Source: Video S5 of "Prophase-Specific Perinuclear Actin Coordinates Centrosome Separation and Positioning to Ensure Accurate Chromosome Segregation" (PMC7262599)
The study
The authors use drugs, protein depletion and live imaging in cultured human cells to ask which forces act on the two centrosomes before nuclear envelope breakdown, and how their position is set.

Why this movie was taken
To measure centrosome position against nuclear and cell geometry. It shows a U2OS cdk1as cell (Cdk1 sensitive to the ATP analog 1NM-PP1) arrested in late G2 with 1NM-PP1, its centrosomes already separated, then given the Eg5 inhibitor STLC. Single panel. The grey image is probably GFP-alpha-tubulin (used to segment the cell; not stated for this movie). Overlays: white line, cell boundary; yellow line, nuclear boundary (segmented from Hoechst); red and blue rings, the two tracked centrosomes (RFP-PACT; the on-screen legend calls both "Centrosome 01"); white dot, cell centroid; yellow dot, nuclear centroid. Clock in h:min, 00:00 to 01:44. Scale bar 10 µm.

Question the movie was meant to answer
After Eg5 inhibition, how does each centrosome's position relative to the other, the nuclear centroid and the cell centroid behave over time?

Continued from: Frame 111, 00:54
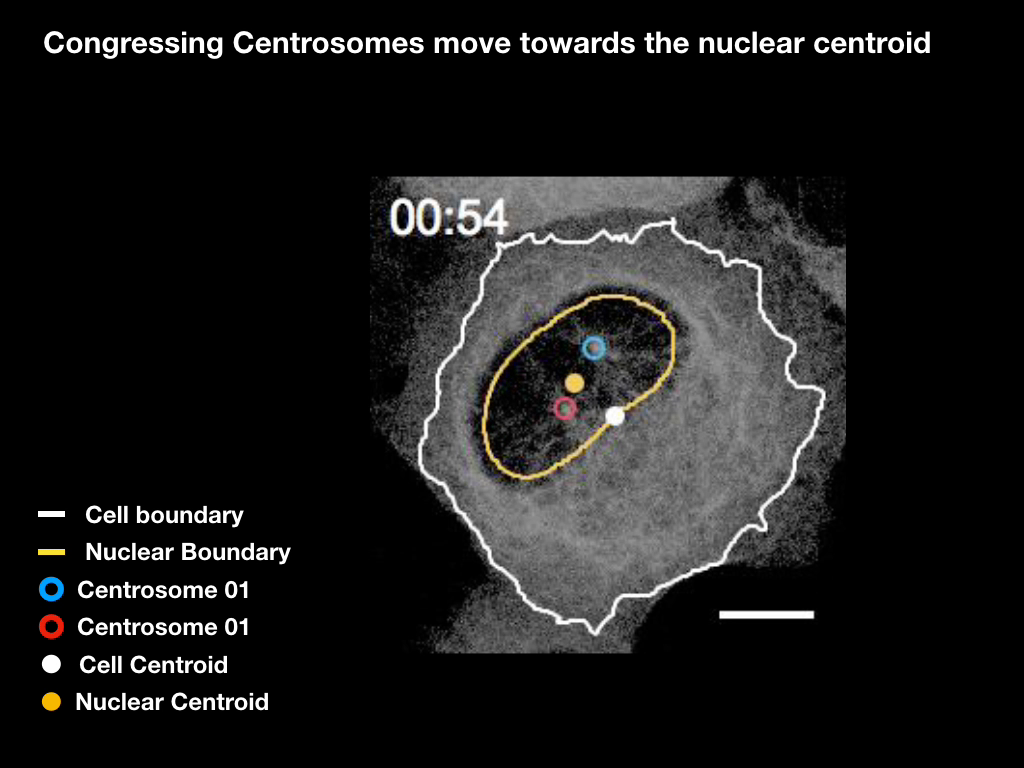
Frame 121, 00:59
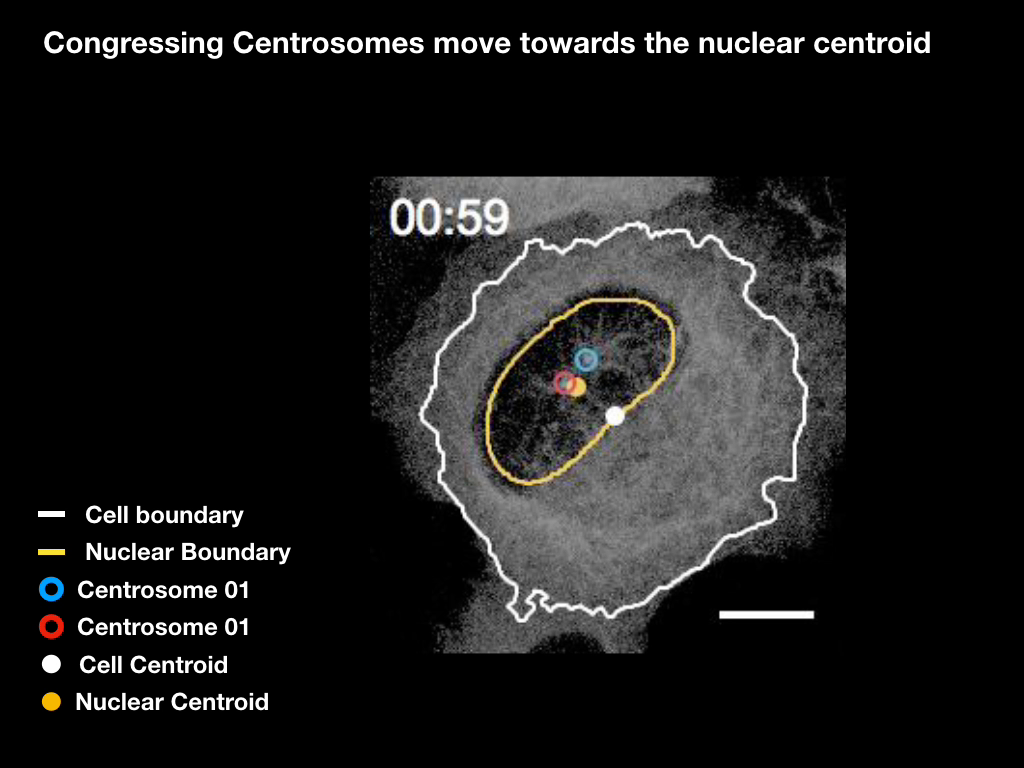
The centrosomes now collapse toward each other near the nuclear centre, the largest inward step so far and well below both earlier minima. Separation halves from about 7.1 to 3.4 µm, closing at roughly 0.7 µm/min, which strengthens the case for a net inward tendency under Eg5 inhibition. The original outer centrosome does most of the travelling, about 3 µm relative to the nucleus. It doesn't stop beside the nuclear centroid on its own side: it crosses the nuclear long axis and ends about 1.4 µm beyond, on the side away from the cell centroid, where its partner also lies. The partner moves about 1.5 µm and reaches 3.1 µm from the nuclear centroid (from 4.2).

The outer centrosome ends about 1 µm farther from the cell centroid, which argues against cell centring for it. Both now sit to one side of the nuclear centre, with their midpoint about 1.8 µm from it. That favours attraction between asters, perhaps through minus-end motors on overlapping microtubules, at least as much as nuclear centring. Whether they stop at the nuclear centre once close will be the better test. Faint filaments still radiate toward both nuclear ends, and the nucleus remains closed.

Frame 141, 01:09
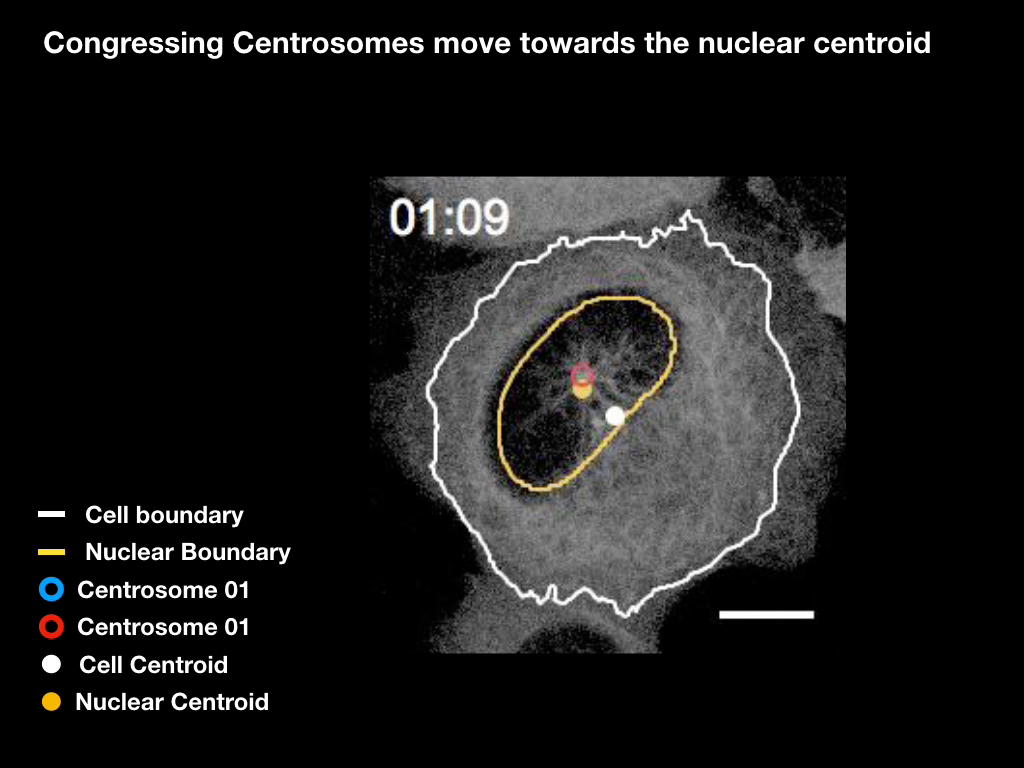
The two centrosomes have probably come together near the nuclear centre, completing the collapse. From 01:04 only one ring is drawn: at 01:04 it carries the original inner centrosome's marker and lies within about 0.6 µm of the nuclear centroid, and at 01:09 it carries the outer one's and lies about 1.4 µm away. So probably a single spot was detected each time, as expected for two centrosomes too close to resolve, but a lost track can't be excluded and their identities can no longer be followed. Microtubules (probable tubulin signal) now radiate in most directions from around this point, resembling one shared aster, which supports a joined pair.

The meeting place doesn't separate the explanations. At 00:59 the pair's midpoint lay about 1.8 µm from the nuclear centroid, and at 01:09 the single ring sits close to that same spot, on the same side. Mutual attraction alone would bring equal asters there. The more central 01:04 position would fit some nuclear centring, but it is one time point and possibly only one of the two centrosomes.

The visible centrosome remains about 5.5 µm from the cell centroid, arguing against cell centring so far. The still-closed nucleus fits continued G2 arrest. Whether the pair stays central is the next test.

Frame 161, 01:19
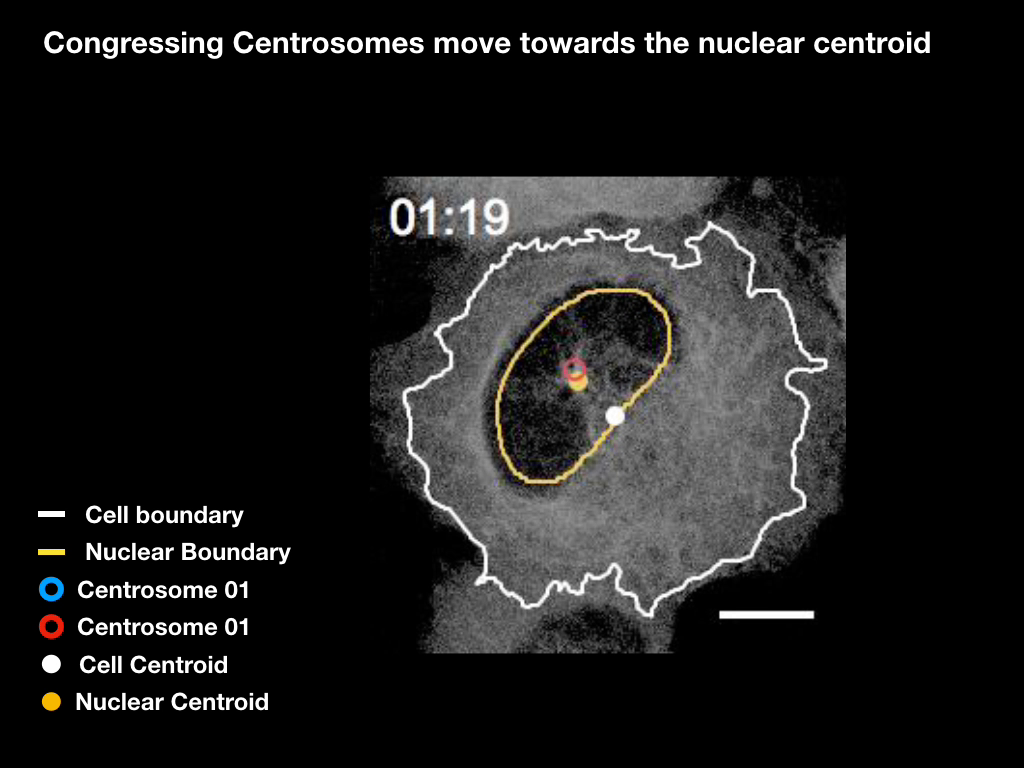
The joined centrosomes, if the single ring does mark both, now stay near the nuclear centre instead of wandering on. They sit about 1.1–1.6 µm from the nuclear centroid for ten minutes, shifting only about 0.5 µm relative to the nucleus, whereas earlier steps often exceeded 1 µm in five. They are being held where they met, close to the pair's 00:59 midpoint, rather than drawn on to the exact centre. Balanced dynein, actin or microtubule forces around the envelope could hold them there, or the pair may simply be anchored. Mutual attraction explains the meeting, and staying put needs only that no net force remains, so active nuclear centring isn't yet shown.

The small offset keeps to roughly the same side, away from the cell centroid, so it may be a real bias rather than fluctuation. The distance to the cell centroid rises from about 5.6 to 6.5 µm, but the nuclear centroid's distance rises equally, so the redrawn cell outline explains it; cell centring still isn't seen.

The shared aster looks fainter, possibly from focus, with a streak of microtubules (probable tubulin signal) still reaching the nuclear margin at 01:14. The nucleus remains closed.

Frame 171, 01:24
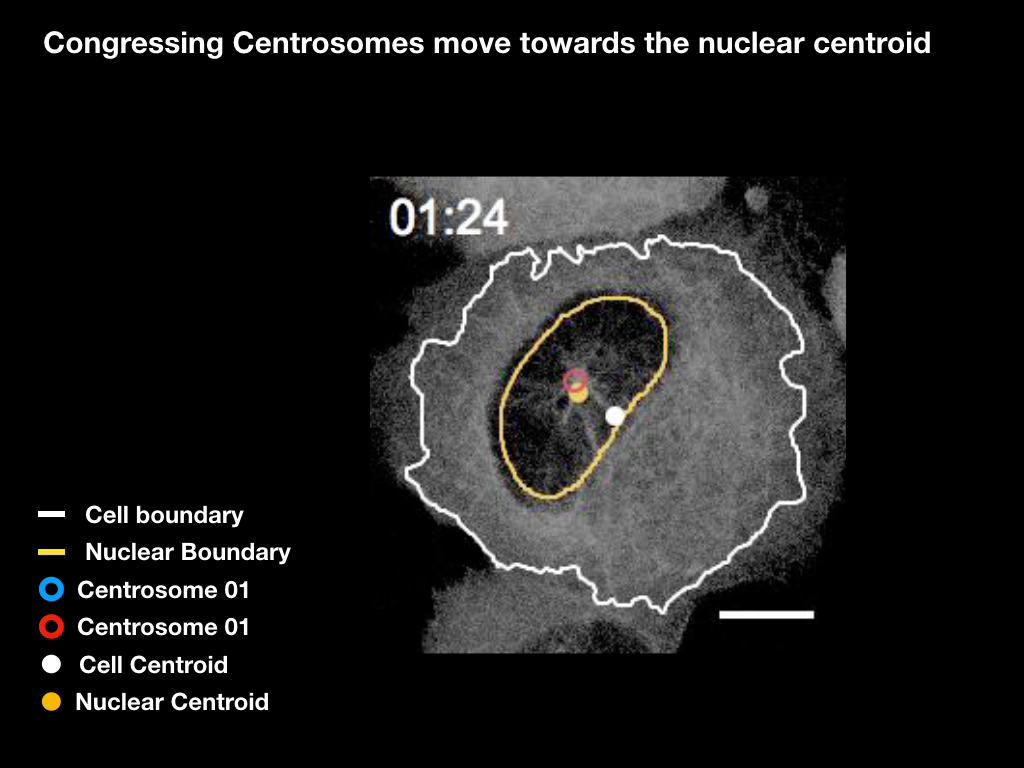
The joined centrosomes, if the single ring still marks both, keep their place on the nucleus: they stay about 1.3 µm from the nuclear centroid, on the same side as at 01:19. That makes 15 minutes with little net drift, strengthening the case for balanced holding or anchorage near the centre, perhaps dynein on the envelope, and for a small real offset.

The pair's distance to the cell centroid falls from about 6.5 to 5.6 µm, but the nucleus shifts by nearly the same step, as does material outside the cell. The redrawn outline and re-centred view therefore explain the change, not cell centring.

Microtubules (probable tubulin signal) again radiate clearly from the pair, so the earlier fading was probably focus. The most distinct run to the nuclear margin on the cell-centroid side. Pushing from there could maintain the offset, though dynein pulling opposite would look alike. The nucleus remains closed.

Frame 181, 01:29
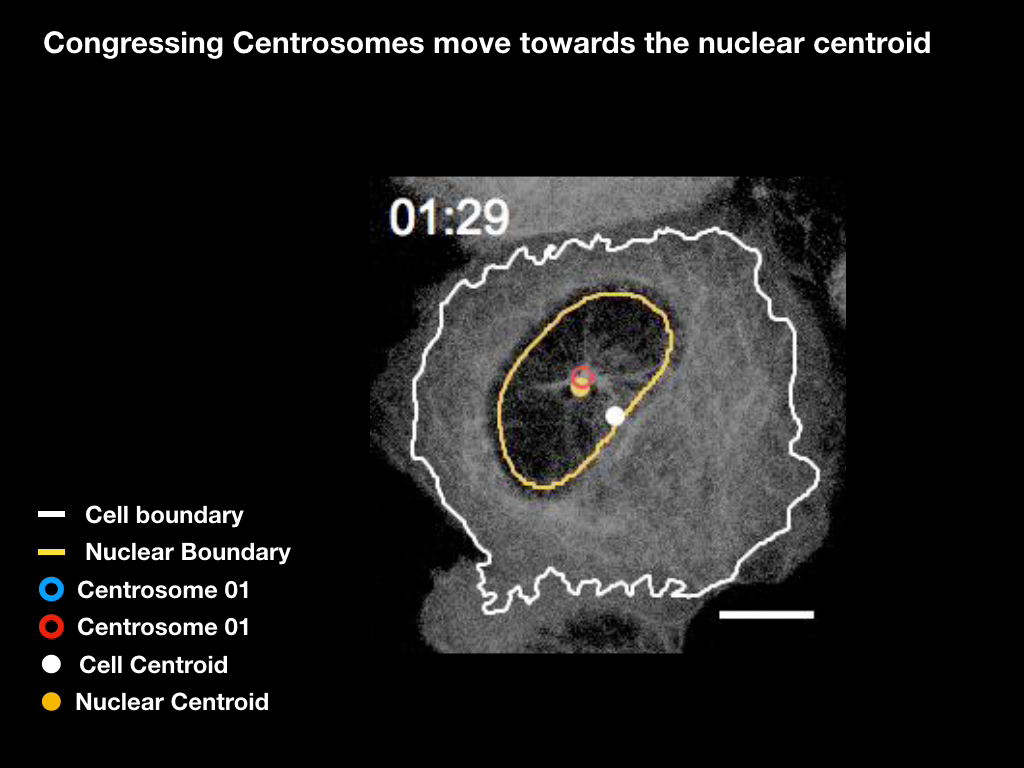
The joined centrosomes, if the single ring still marks both, remain near the nuclear centre while the microtubules around them change. They sit about 1.2 µm from the nuclear centroid (1.4 before), having moved only about 0.6 µm relative to the nucleus, mostly sideways. The pair has now been held within about 2 µm of the centre for 20 minutes, far steadier than either centrosome was before the collapse.

Microtubules (probable tubulin signal) now stretch across the nucleus to opposite flanks, with a fainter streak toward one end, while the bundles on the cell-centroid side have faded. The offset persists without them, which weakens my 01:24 suggestion that pushing from that side maintains it, though focus could hide filaments. Forces spread around the aster, whether pushing or dynein pulling, or simple anchorage to the envelope, fit better.

The cell centroid is still about 5.3 µm away, and the small decrease is within outline error. The nucleus remains closed.

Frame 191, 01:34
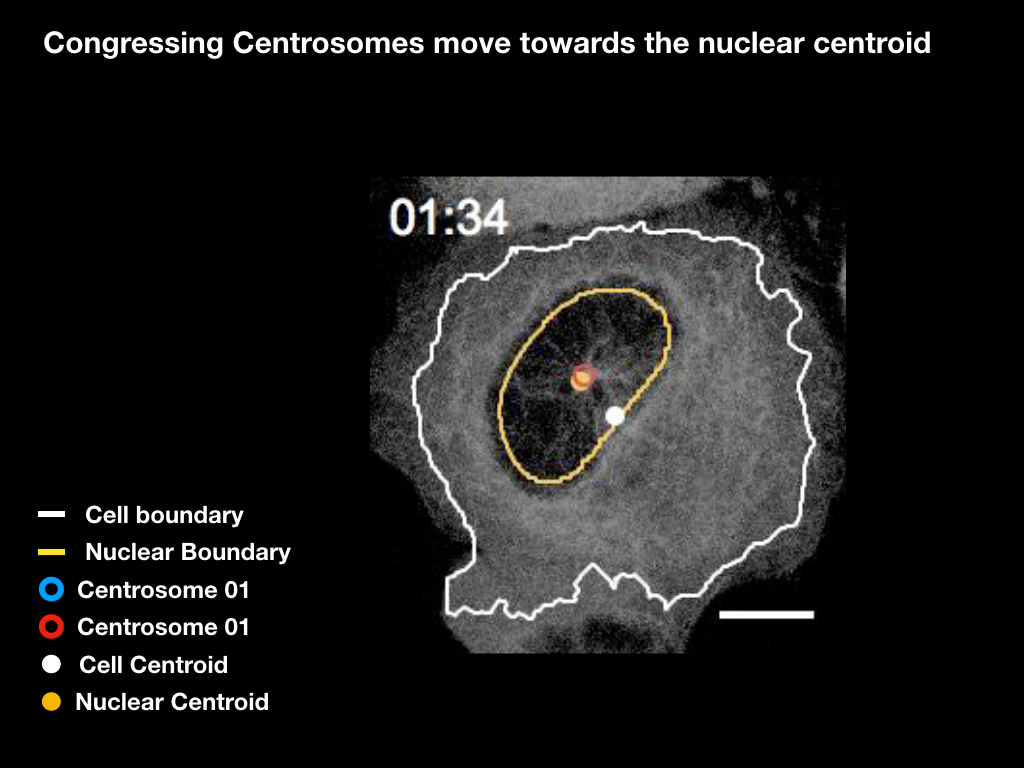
The joined centrosomes, if the single ring still marks both, settle closer to the nuclear centre, now about 0.7 µm from its centroid (1.2 before) and the nearest since 01:04. Much of the gain comes from the nuclear centroid shifting toward them, and a step of about 0.5 µm is within fluctuation. The shrinking offset weakens my 01:19 and 01:24 suggestion of a real, persistent bias; loose centring within about 2 µm, now lasting roughly 25 minutes, describes it better.

The pair's microtubules (probable tubulin signal) are again spread as several faint rays toward one nuclear end and both flanks, replacing the pronounced streak across the nucleus. The pair stays central as these filaments change, so no single bundle appears to set its position. Balanced pushing, distributed dynein pulling or envelope anchorage all remain possible.

The cell centroid is still about 5.4 µm away, so cell centring remains unsupported. The nucleus remains closed.

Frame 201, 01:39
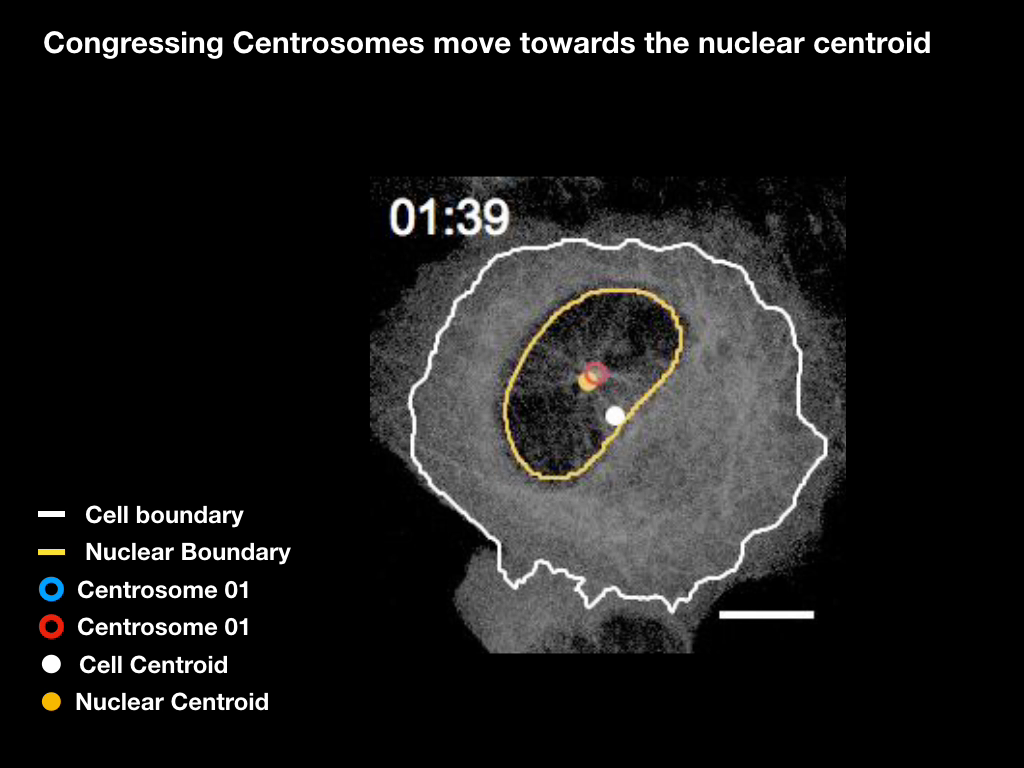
The joined centrosomes, if the single ring still marks both, keep hovering near the nuclear centre rather than settling exactly on it. They drift from about 0.7 back to 1.2 µm from the nuclear centroid, moving only about 0.5 µm relative to the nucleus, which is within earlier fluctuation. Central holding has now lasted about 30 minutes, and this give-and-take fits loose centring or anchorage better than a tight lock.

The pair and the nucleus shift together in the view, so the fall in the pair's distance to the cell centroid, from about 5.4 to 4.9 µm, isn't cell centring. The nuclear centroid nears that reference by a similar amount, and the outline has been redrawn to exclude much of a neighbour.

Microtubules (probable tubulin signal) look fainter around the pair, with one short streak toward the nearer flank, yet its position barely changes. That again suggests distributed dynein or pushing forces, or envelope attachment, rather than one bundle. The nucleus still excludes the signal, consistent with continued G2 arrest.

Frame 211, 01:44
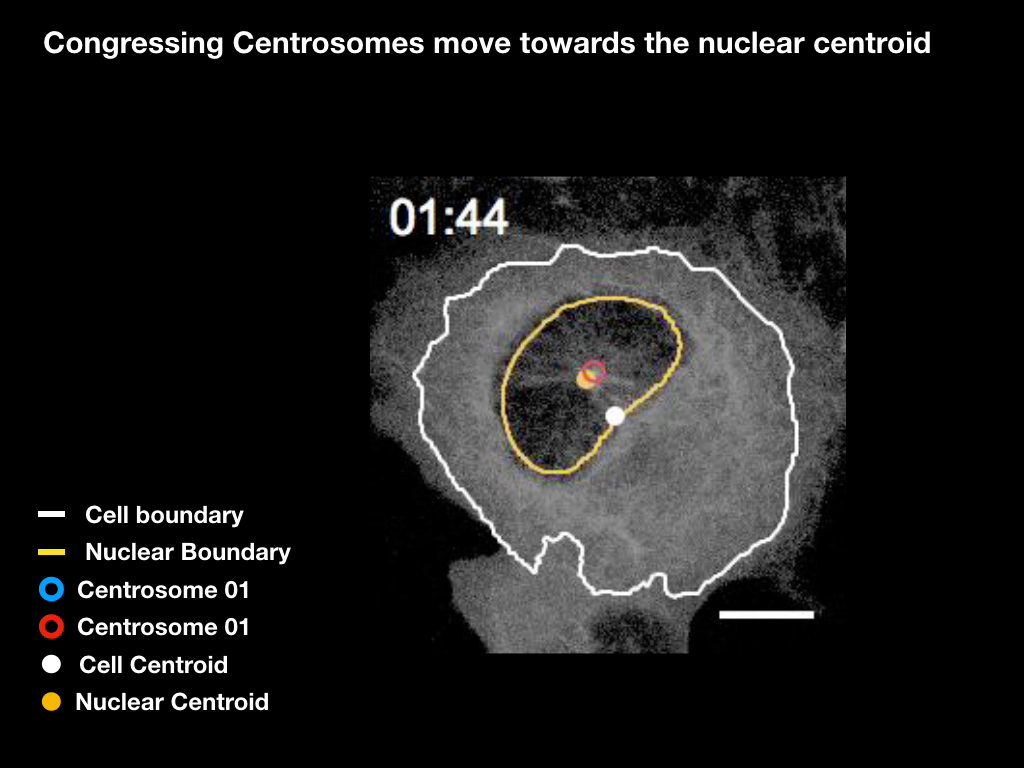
The joined centrosomes, if the single ring still marks both, end the movie held near the nuclear centre, about 1.1 µm from its centroid, essentially unchanged. Microtubules (probable tubulin signal) again run across the nucleus toward opposite flanks, yet the pair barely moves, still fitting balanced dynein or pushing forces, or envelope anchorage. The nucleus looks slightly shorter, with a shallow concavity on the cell-centroid side, but stays closed, and the pair keeps its central place as the outline changes.

Over the whole movie, Eg5 inhibition is followed by a fluctuating loss of separation, from about 12 µm to a fast collapse around 00:54–01:04. About 40 minutes within 2 µm of the nuclear centroid follow, while the cell centroid remains about 5 µm away. In this cell, nuclear rather than cell centring describes the outcome. But the pair's midpoint already lay within about 2 µm of the nuclear centroid from the start, so attraction between the asters could have brought them here without any centring force. Separating these needs perturbation experiments.

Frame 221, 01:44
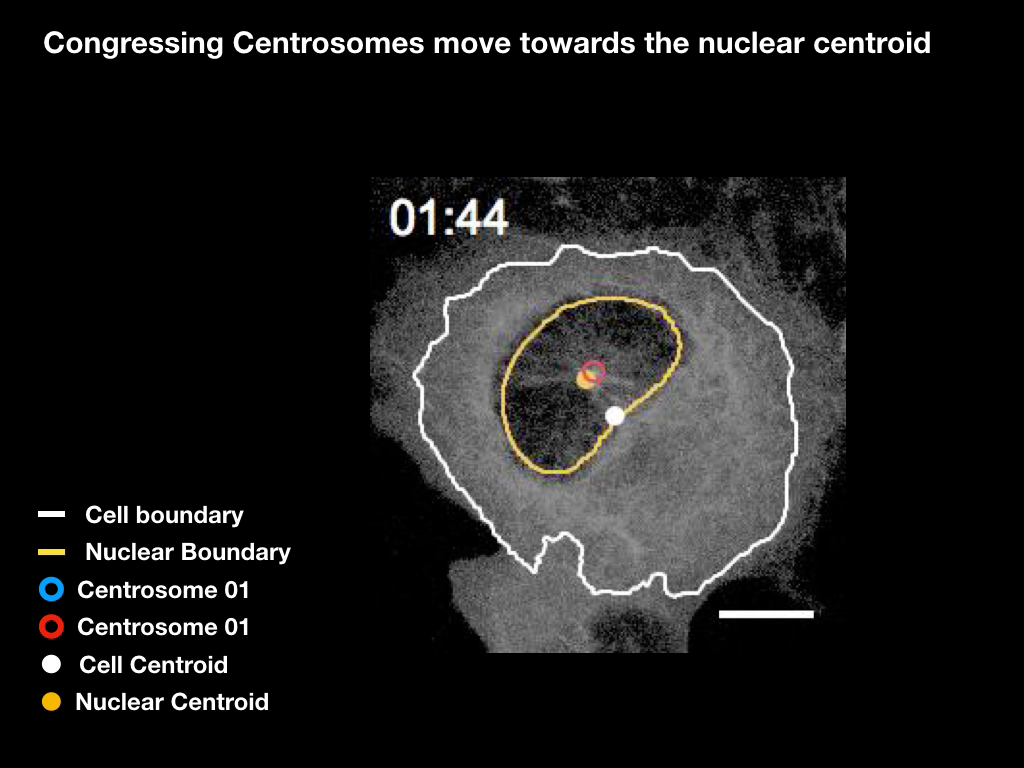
The system does not advance here: the clock still reads 01:44 and this is the same time point held, so it adds no further evidence of stability. The joined centrosomes, if the single ring still marks both, remain about 1 µm from the nuclear centroid and about 5 µm from the cell centroid. The same microtubules (probable tubulin signal) cross the closed nucleus toward its flanks.

The conclusion therefore rests on the roughly 40 minutes from 01:04 to 01:44, when the pair stayed near the nuclear centre. That favours the nuclear over the cell centroid as the better description of where this one pair rests. It doesn't show a centring force, because two asters attracting each other around a midpoint that was never far from the nuclear centroid would end in the same place. Without an untreated G2-arrested cell alongside it, the movie alone cannot prove that losing Eg5 activity caused the collapse. Nor can it tell balanced dynein or pushing forces from attachment to the envelope.

